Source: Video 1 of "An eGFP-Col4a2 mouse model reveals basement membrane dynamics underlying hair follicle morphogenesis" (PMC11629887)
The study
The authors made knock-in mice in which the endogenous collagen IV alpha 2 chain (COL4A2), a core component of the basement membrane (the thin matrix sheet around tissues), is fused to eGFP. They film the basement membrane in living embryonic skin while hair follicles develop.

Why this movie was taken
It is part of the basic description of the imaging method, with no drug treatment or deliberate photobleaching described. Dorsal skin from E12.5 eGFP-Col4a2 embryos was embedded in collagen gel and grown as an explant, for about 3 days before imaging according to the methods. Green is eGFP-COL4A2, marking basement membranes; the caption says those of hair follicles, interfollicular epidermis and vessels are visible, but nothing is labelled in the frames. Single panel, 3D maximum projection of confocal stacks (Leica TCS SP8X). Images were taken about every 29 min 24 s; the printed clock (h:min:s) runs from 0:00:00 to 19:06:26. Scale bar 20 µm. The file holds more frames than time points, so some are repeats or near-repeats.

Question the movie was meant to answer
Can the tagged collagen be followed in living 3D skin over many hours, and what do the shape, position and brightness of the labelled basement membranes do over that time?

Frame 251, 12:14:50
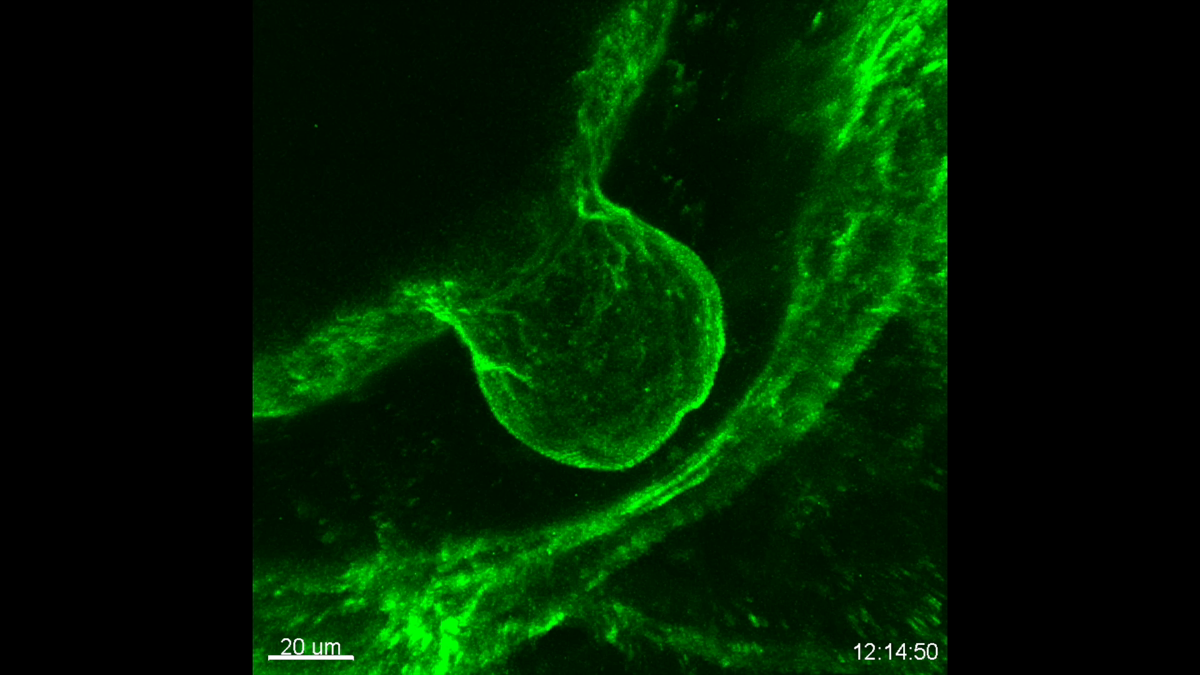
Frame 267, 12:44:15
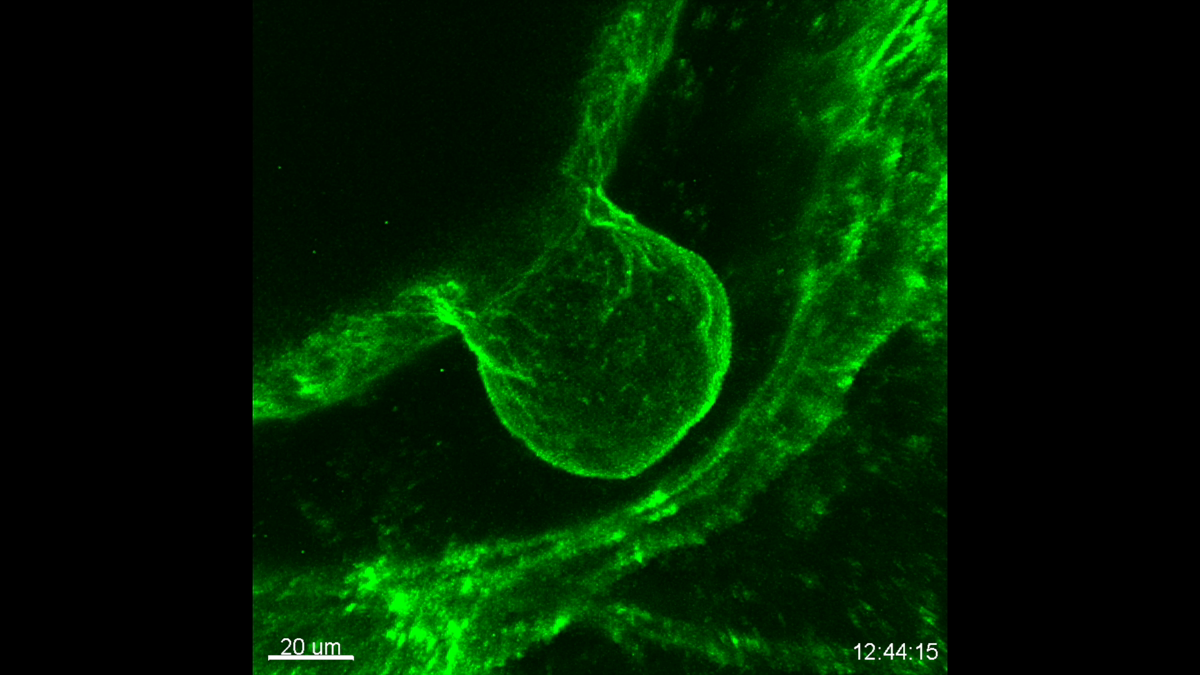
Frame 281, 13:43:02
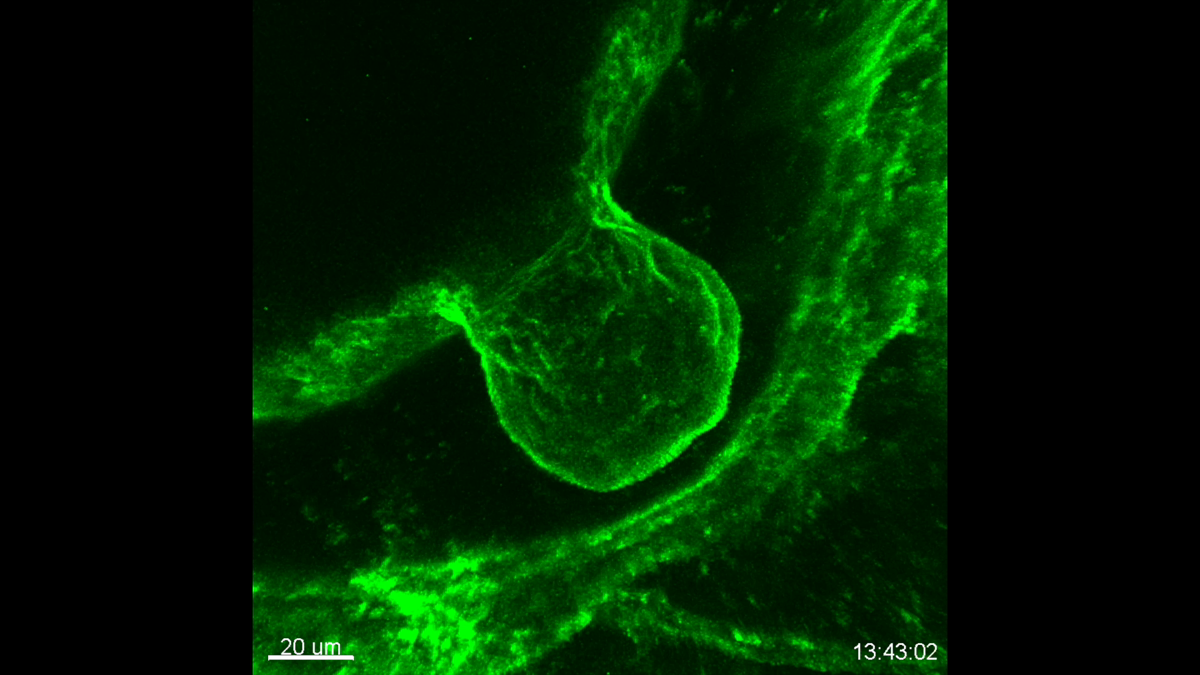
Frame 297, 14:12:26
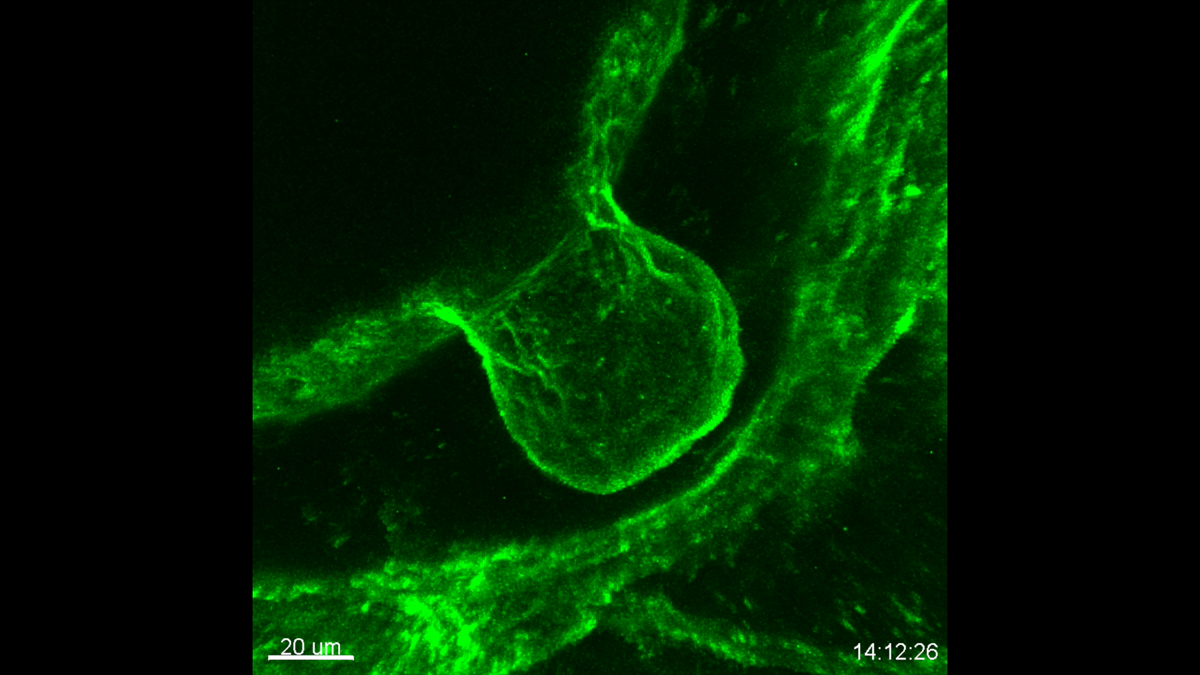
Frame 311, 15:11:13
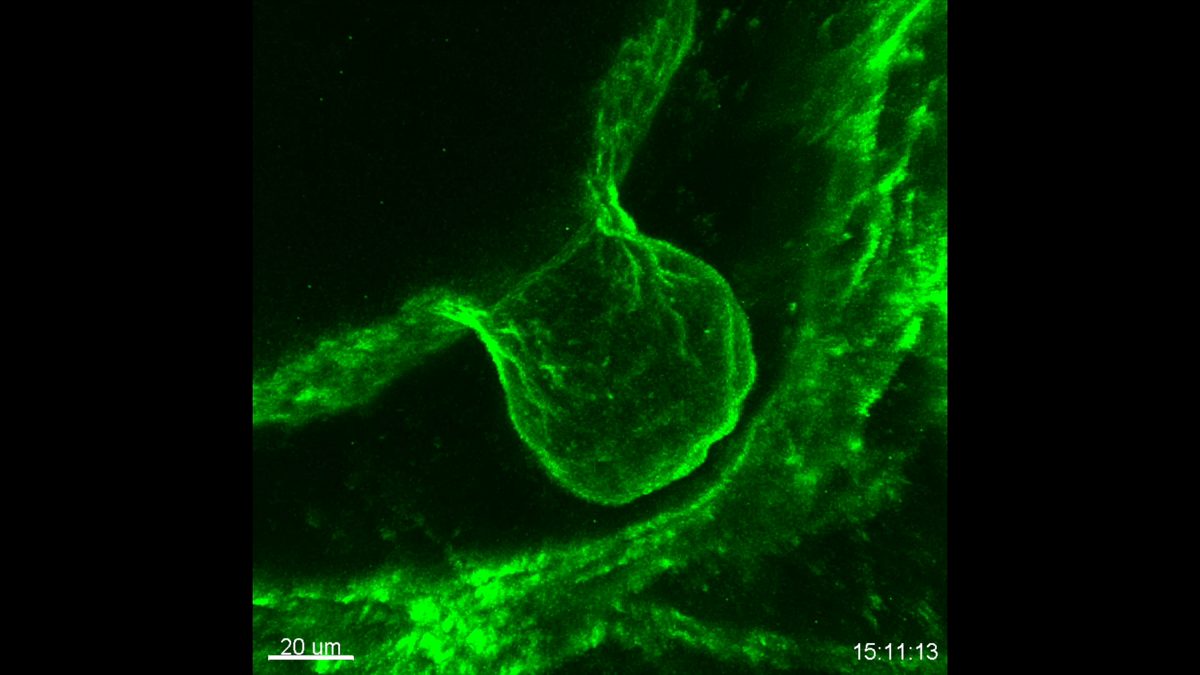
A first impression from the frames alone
The growing basement membrane wrinkles, first beside the vessel and later on both flanks. Frames: a notch forms on the vessel-facing flank at 11:45, disappears, and returns as steps at 13:13, 14:41 and 17:38. By 18:07 that flank is scalloped with loops between rim and inner line, and the opposite flank gains a notch and loops. By 19:06 the stretches beside the tip straighten again. Growth alone would be expected to stretch a covering flat. Wrinkling during enlargement instead implies surplus sheet, or compression along the flank. Inference: local collagen IV supply may outrun epithelial growth between pulses, or the flank may be compressed between tip and vessel. The far flank has no vessel beside it, so vessel contact cannot be the only cause.

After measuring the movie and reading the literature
Follicle tip probably starts to indent, not wrinkle
In the one follicle filmed, the main dent in the membrane stays at one place, the tip facing the vessel, where follicles normally fold inward over the dermal papilla, while smaller dents on the sides remain unexplained.

What cannot be tested comes first: this is a one-colour maximum projection of one follicle, so neither the 3D sheet area nor the cells beneath it can be measured. Causes below are inferred.

The first reader saw notches on the flank beside the vessel, then on both flanks, and read them as wrinkling of a surplus sheet. The notches are real, but the main one seems misplaced anatomically. The neck line in a late frame gives a follicle axis pointing about 45 degrees down-right, at the vessel (by eye), and Figure 1J shows the same follicle rotated with that side at the bottom. The "flank" is therefore the tip.

Rim tracing puts depth there above 0.4 um in 13 of 14 usable late points, against 1 of 13 early points. The deepest point lies at 37.5-51 degrees in 19 of 19 points from 9.3 to 18.1 h. The bottom sector, measured identically, shows no rise. Excess rim length is at most 0.7 percent at the points sampled from 1.5 to 17.6 h, though slack hidden in depth is not excluded.

A lasting dent there fits the start of the concavity that will hold the dermal papilla. The paper defines the tip by two bending points. Tips are cupped in 3 of 4 other movies, but forming from flat is seen in only one, Video 3. Figure S3A shows how such a cup gives a rim and an inner arc in projection. Against this, the dent is only about 1 um deep and falls and rises (0.39 um at 17.2 h, 1.39 um at 17.6 h) instead of steadily deepening; Video 3's depth also fluctuates. I put tip concavity at 0.7.

The flanks are less clear. The far flank exceeds 0.4 um in 8 of 14 late points and 0 of 13 early, from about 15 h. The right flank does so in 3 of 14, with one isolated dent at 6.4 h. One rounded cell in Video 5 bulges the membrane and a control stalk in Figure 5A is scalloped, so moulding to cells is plausible (0.45). But those bulges point outward, the other movies' flanks look smooth, and the upper stalk is reported to shorten, so local buckling stays possible.

The source paper, the only one I opened, shows the notched tip in Figure 1J without comment. A second collagen IV mouse paper (abstract only) reports membrane deformation during budding and may cover more. Nothing firm is left as new: the main finding is probably ordinary tip indentation, and the surplus-sheet reading is unsupported, though not disproved for the flanks.

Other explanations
1) Surplus collagen IV sheet or buckling: about 0.1 for the tip dent, about 0.2 for the flanks. Against: in-plane excess length is under 1 percent at sampled usable points and the dent position is fixed. For: upper stalk shortens about 12 percent in 7 h while the tip grows about 31 percent (Fig. 2C read by eye); loops on both flanks late. Not excluded, because 3D area is unmeasured.
2) Compression by the vessel: about 0.15 for the tip dent. For: vessel nears as the dent grows, in this one movie. Against: tips in V2-V4 are cupped with no vessel pressed on them.
3) Projection overlap or tilt: about 0.5 as a contribution to inner lines and loops; it does not by itself explain a notch in the outer silhouette.
4) Trace noise or drift: under 0.1 for the tip dent (bottom sector flat), higher for single-point events.

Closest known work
Only paper opened: PMC11629887 (the source). Same: this follicle, a concave tip as normal shape, regional BM expansion. Differs: timing of the first dent and the flank dents are not described. Not opened, search abstracts only: PMC10557719 (mTurq2-Col4a1 mouse; BM deformation observed during hair follicle budding, abstract cut off), which may already cover this; PMC10866703 (forces in placode invagination); PMC9205045 (mitotic rounding in epidermis). Left as new: nothing firm; an onset time near 9-10 h and flank dents of about 1 um in one follicle.

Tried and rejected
First traces jumped on to the vessel at 18.6-19.1 h (false 3.2 um); retraced, still unreliable and now dropped from counts. Early depths at 0-0.5 h (up to 0.97 um) and 2.45 h (1.24 um) go against a clean early baseline; the 2.45 h value coincides with a narrow trace spike, and bright dots near the rim are the likely cause. Smoothed-radius residual rejected because flattening dominates it. V5 curve-fit residuals (range 7.7 to 12.5 px) mix bulge and fit error, so that bulge rests on the image. V3 depth is not monotonic and may include a focus change. 3D area and cell-by-cell matching could not be tested.

